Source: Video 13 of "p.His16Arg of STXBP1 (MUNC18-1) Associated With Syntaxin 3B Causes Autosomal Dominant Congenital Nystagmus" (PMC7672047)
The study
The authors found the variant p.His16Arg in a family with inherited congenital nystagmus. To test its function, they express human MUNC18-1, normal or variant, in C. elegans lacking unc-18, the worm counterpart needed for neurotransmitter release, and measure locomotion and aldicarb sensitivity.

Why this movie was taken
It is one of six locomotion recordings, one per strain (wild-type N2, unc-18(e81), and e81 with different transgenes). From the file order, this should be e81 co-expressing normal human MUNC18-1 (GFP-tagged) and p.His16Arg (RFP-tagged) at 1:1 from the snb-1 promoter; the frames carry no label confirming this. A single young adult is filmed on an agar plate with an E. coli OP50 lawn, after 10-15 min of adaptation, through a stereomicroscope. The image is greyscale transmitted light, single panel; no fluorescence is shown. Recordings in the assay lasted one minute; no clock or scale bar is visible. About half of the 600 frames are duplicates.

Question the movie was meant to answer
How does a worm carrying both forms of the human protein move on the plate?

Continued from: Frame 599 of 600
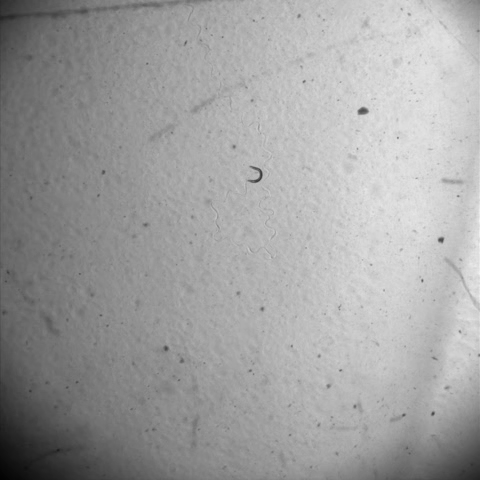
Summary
Crawling in this worm depends on motor neurons releasing transmitter through SNARE-driven vesicle fusion, which needs UNC-18 or, here, probably its human counterpart MUNC18-1. Cholinergic drive contracts one muscle row while GABAergic input helps relax the other, and passing this alternation along the body pushes the worm over the agar.

Times assume a one-minute recording. The worm crawled, probably forward, for about 10 s (frames 1-101) at about 0.23 body lengths per second, with cycles of about 2.6 s and little slip. It bent into a deep C by about 14 s (frame 143) and stopped for about 1.5 s (frames 148-165). It then resumed on the same course, but at about 0.17 body lengths per second, a pace it kept on average to the end. Three turns to the same side followed, evident by about 30, 46 and 50 s (frames 301, 457, 501), the second after a hesitation of under a second. Cycles after the stop took from about 3 to over 5 s, longest around the stop and first turn. It then steered the other way, came within about a tenth of a body length of its early track and ended in another deep C beside it (frame 599). Release therefore supported propulsion, steering and repeated recovery.

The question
The worm crawls actively and with good coordination: bends alternate between muscle rows and travel toward the tail (frames 25-101, 361-397), and each ordinary cycle carries it about 0.6-0.75 of its length from start to end. It turns sharply and restores alternation each time. Its pace stepped down by about a quarter after the stop and did not return, but it did not keep falling, and the loss is mainly of tempo.

The movie answers the descriptive question clearly for this individual, but only partly answers the genetic one. In the companion recording that by file order should be wild type, a worm crawled steadily at about 0.21 body lengths per second with shallower bends and cycles of about 2 s; in the one that should be unc-18(e81), the worm barely advanced for 40 s and then crawled slowly. This worm averaged 0.17, much nearer the first. If the genotypes are as inferred, p.His16Arg does not abolish crawling when expressed with normal MUNC18-1. The slower tempo could reflect mild interference, transgene level or individual behaviour, and how each form contributes cannot be seen. That needs all strains, more worms and aldicarb.

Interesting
The worm made no reversal at any point, whereas a companion transgenic worm reversed for more than a body length. This could mean a stable forward state, or weaker reversal drive through AVA-type interneurons. Confidence is high that there was none here, low on the cause. Counting reversals blind in all six strains, with and without food, and imaging AVA calcium would test it.

The stop in a held C (frames 148-165) suggests that the rhythm stalled while muscle tone persisted. RIS activation is known to halt worms with posture and tone kept (PMC6736843); dopaminergic slowing on food or a brief release deficit are alternatives. I favour behavioural state, with low confidence. Pause rates could be compared off food, in *cat-2* animals or after RIS silencing, across the strains.

Three turns bent toward the same side before steering switched and brought the worm back beside its track without joining it. Temporary SMD-like steering bias, local food search or chance could explain this. The pattern is clear, its meaning uncertain. Longer tracking with ventral side identified, fresh versus uniform lawns, and SMD imaging would help.

